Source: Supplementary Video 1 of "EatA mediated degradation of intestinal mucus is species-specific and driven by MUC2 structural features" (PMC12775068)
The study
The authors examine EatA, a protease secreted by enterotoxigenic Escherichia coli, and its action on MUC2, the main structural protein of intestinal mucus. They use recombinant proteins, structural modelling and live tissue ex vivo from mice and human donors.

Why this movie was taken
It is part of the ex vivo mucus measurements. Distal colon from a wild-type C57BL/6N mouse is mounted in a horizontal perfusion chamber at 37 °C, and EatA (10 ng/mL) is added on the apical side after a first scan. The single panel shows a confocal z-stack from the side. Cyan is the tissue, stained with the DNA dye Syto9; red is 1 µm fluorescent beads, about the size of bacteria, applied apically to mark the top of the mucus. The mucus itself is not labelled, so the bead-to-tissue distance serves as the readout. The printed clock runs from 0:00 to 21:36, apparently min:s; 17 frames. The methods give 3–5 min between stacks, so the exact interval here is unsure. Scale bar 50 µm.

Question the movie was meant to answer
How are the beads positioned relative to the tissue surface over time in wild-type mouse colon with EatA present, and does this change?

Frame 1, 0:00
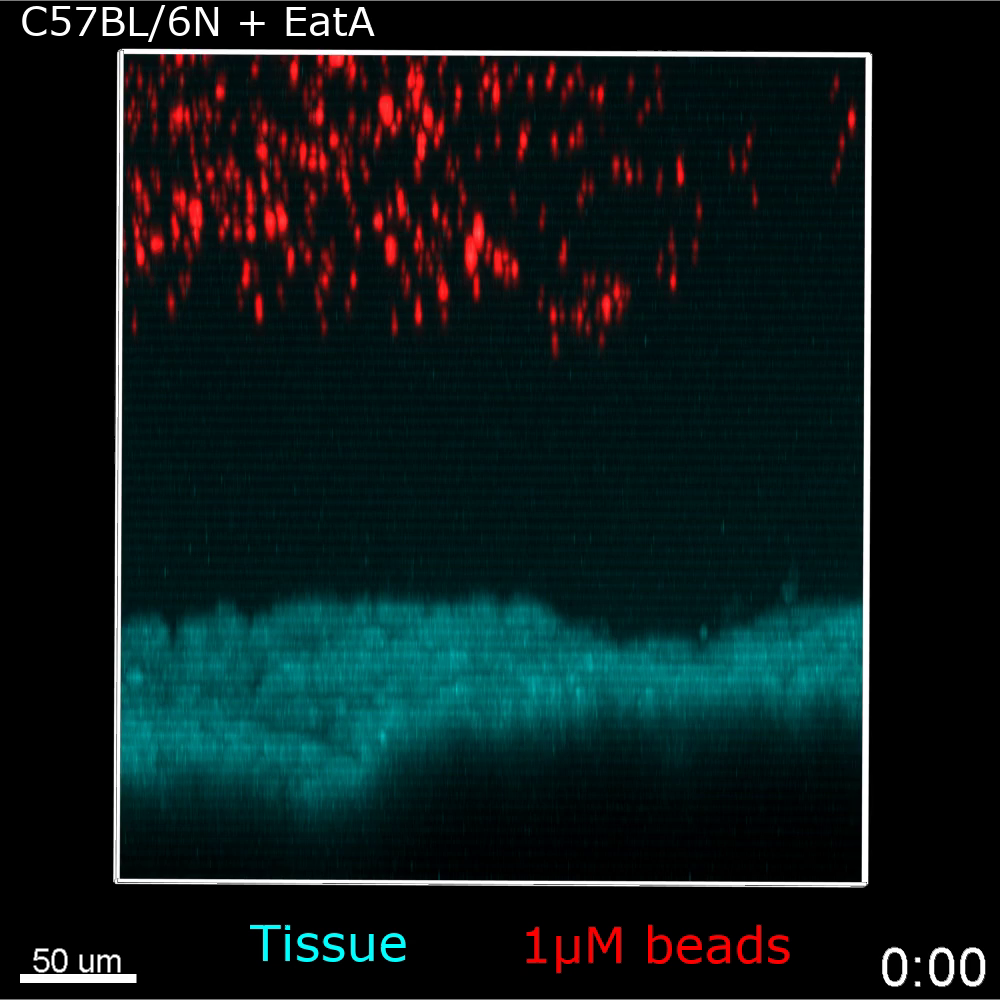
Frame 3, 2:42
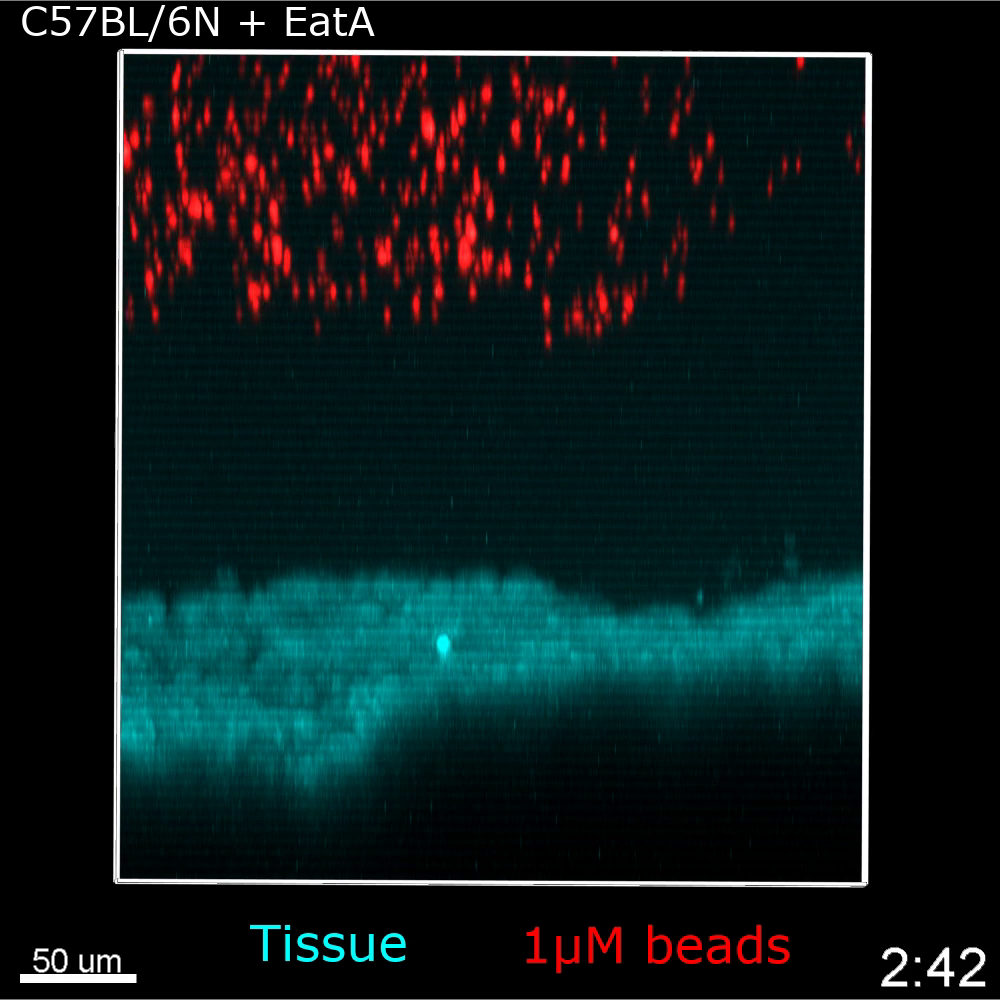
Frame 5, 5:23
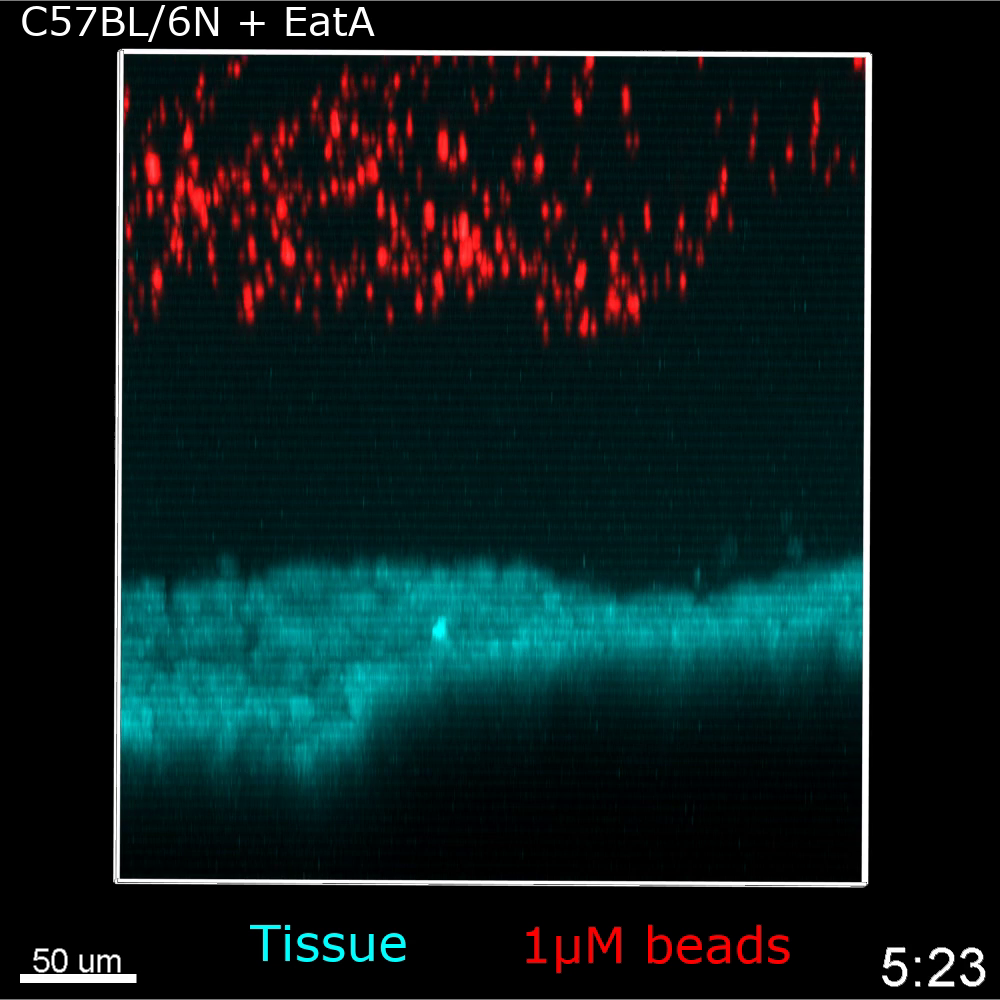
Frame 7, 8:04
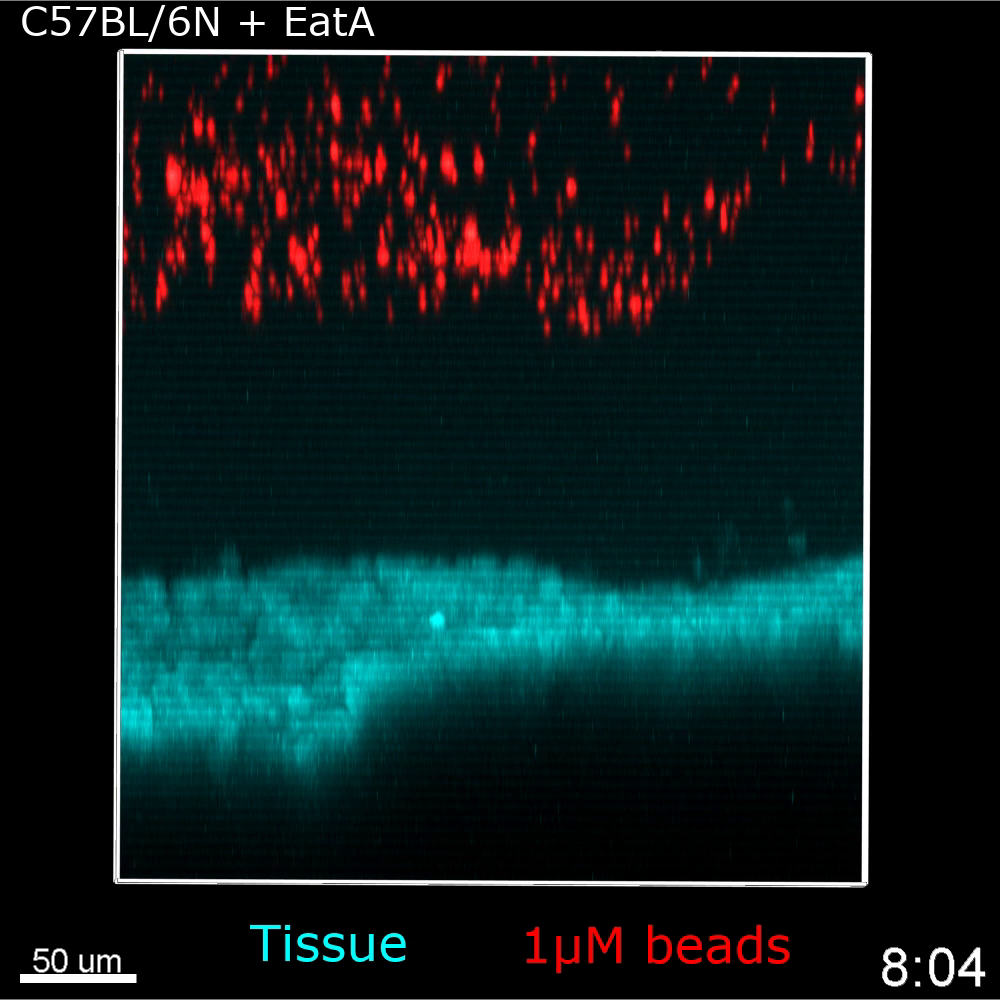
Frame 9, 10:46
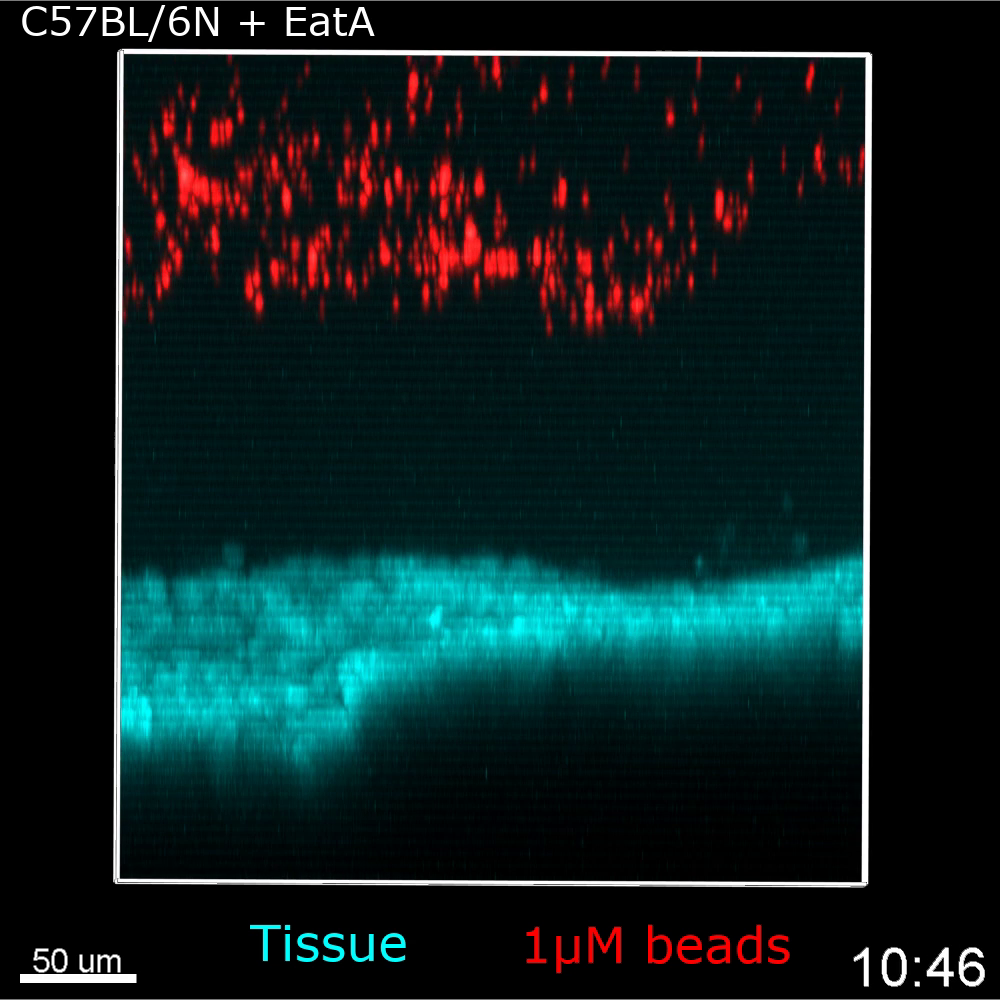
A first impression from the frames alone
Lowest beads follow the rising tissue late and only partly, then stay up when the tissue sinks, as a viscoelastic or recoiling gel would. Seen: most of the tissue's rise (about 16 µm) is over by 5:23. Over the sheets as a whole, the lower bead limit also creeps up by an estimated 7–8 µm. Less than half of that comes by 5:23, most of the rest by about 9:25, and then it holds. The stepwise notes treated this limit as nearly stationary, so the cumulative rise is easy to miss. When the tissue later sinks about 5–6 µm, the beads do not follow. Known: polystyrene beads are denser than buffer, so an upward shift of supported beads is not settling. Inference: the mucus may first be squeezed by the rising explant, then relax by pushing its upper surface up and swelling back. That would give a rough compression-and-recovery test of the gel, showing it still behaves elastically with EatA present. Loss of a few of the lowest beads, shared focus drift or fresh secretion could mimic parts of it.

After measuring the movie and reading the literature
Mucus-surface beads rise late, but recoil is unproven
In one recording of living mouse colon the tissue rises about 16–20 µm within minutes while most of the lowest trackable beads above it creep up only about 7 µm over 20 minutes, a lag that is real but small and cannot be told apart from mucus growth, tilt or sample movement.

First, the limits: recoil needs a fixed reference, labelled mucus and a controlled push. None exists in this movie, so no cause is tested here.

The motion is partly confirmed. The epithelium rises about 16 µm by 5:23, peaks at 18–21 µm and later sinks 2–4 µm, up to 6 µm in some columns. Of 18 lowest-bead candidates, six can be followed reliably through all frames. Five of six end higher; the median is 3.0 µm at 5:23, 5.0 at 9:25 and about 7 from 12:07 onward. That supports the first reader's size and delay. It is not field-wide: the right-hand lower limit falls 5–12 µm, the pooled limit rises only 3 µm, and all six beads slip 5–10 µm rightward while tissue drifts slightly left. The effect is under two 5 µm slices.

The recoil reading is not supported. In Video 2, labelled wild-type control, tissue falls about 40 µm. Beads dip 5.5 µm at first, then rebound, and 13 of 15 end above their start. A gel stretched by falling tissue should draw beads down, not up. This is not a clean test, since the first dip may be a stage jump and the pooled limit ends near zero. In Video 4, humanised control, 7 of 7 beads rise about 30 µm with 31 µm of tissue rise; the pooled gap is steady, though tracked beads trail slightly, which mildly favours some lag in the gel.

My preferred account, about 60% and inferred, is a bead layer loosely coupled to a moving explant, with growth and tilt. Late gap widening of 0.3–0.5 µm/min is below the 2 µm/min reported for distal colon (PMC11271379). Growth cannot explain the early shrinkage of the gap; squeezing stays possible, at about 20%.

The paper states a constant wild-type distance. Fig. 4B shows a small dip and recovery; its six time points all match Video 1, yet it is labelled control. The Fig. 4A stills marked '+EatA' are recognisably Video 2, labelled control. Labels therefore conflict, and 'still elastic with EatA present' is unsafe. The gap stays large in both wild-type recordings, so this alone does not overturn the paper's conclusion. The replicates in Fig. S3 could not be opened.

Verdict: a real but small, one-sided displacement in one movie, low interest as mechanics; the label mismatch is the more useful by-product.

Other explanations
(1) Viscoelastic squeeze then recoil (about 20%). For: gap dips then partly recovers; a slight lag also shows in 7 tracked beads of Video 4. Against: in Video 2 a stretched gel should be drawn down after the tissue, yet beads rebound upward past their start (13 of 15); the Video 1 rise is one-sided; no force measured. Video 2's first-step dip could be a shared stage or focus jump, so it is not a clean test.
(2) Wholly tilt, translation or depth projection (about 15%). For: left up, right down, sideways slip. Against: central beads rise 8–12 µm individually.
(3) Shared focus drift alone (under 5%): tissue and beads move by different amounts, and in opposite directions in Video 2; drift as a contribution is not excluded.
(4) Loss of low beads: rejected as sole cause; the same beads persist.
(5) EatA effect: cannot be judged because of the label conflict.

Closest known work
PMC11271379 (opened), nearest: mouse distal colon mucus grows about 2 µm/min ex vivo by release plus expansion. Same: explant, mucus surface rising over time. Differs: bulk thickness, no tracking of tissue and beads. Left as new: only that tissue and tracked beads move by different amounts and with a lag, in one movie.
PMC3875541 (opened): explant mucus thickness and growth during infection; no mechanics.
PMC11529412, PMC11045866, PMC8463863 (abstracts only): ex vivo colonic mucus growth/penetrability.
None found in 7 searches that use spontaneous explant motion as a mechanical test; the search covers titles and abstracts only.

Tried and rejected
Pooled lower-limit percentiles (mix rise on the left with arrivals on the right); argmax-gradient edge (snaps to 5 µm slices); nearest-neighbour tracks (overestimate); tissue registration in Video 2 (failed on the first jump, edge used). My earlier statement that the rise does not hold after about 9–12 min was too strong: the six-bead median plateaus. My earlier statement of no lag in Video 4 holds for the pooled limit only.

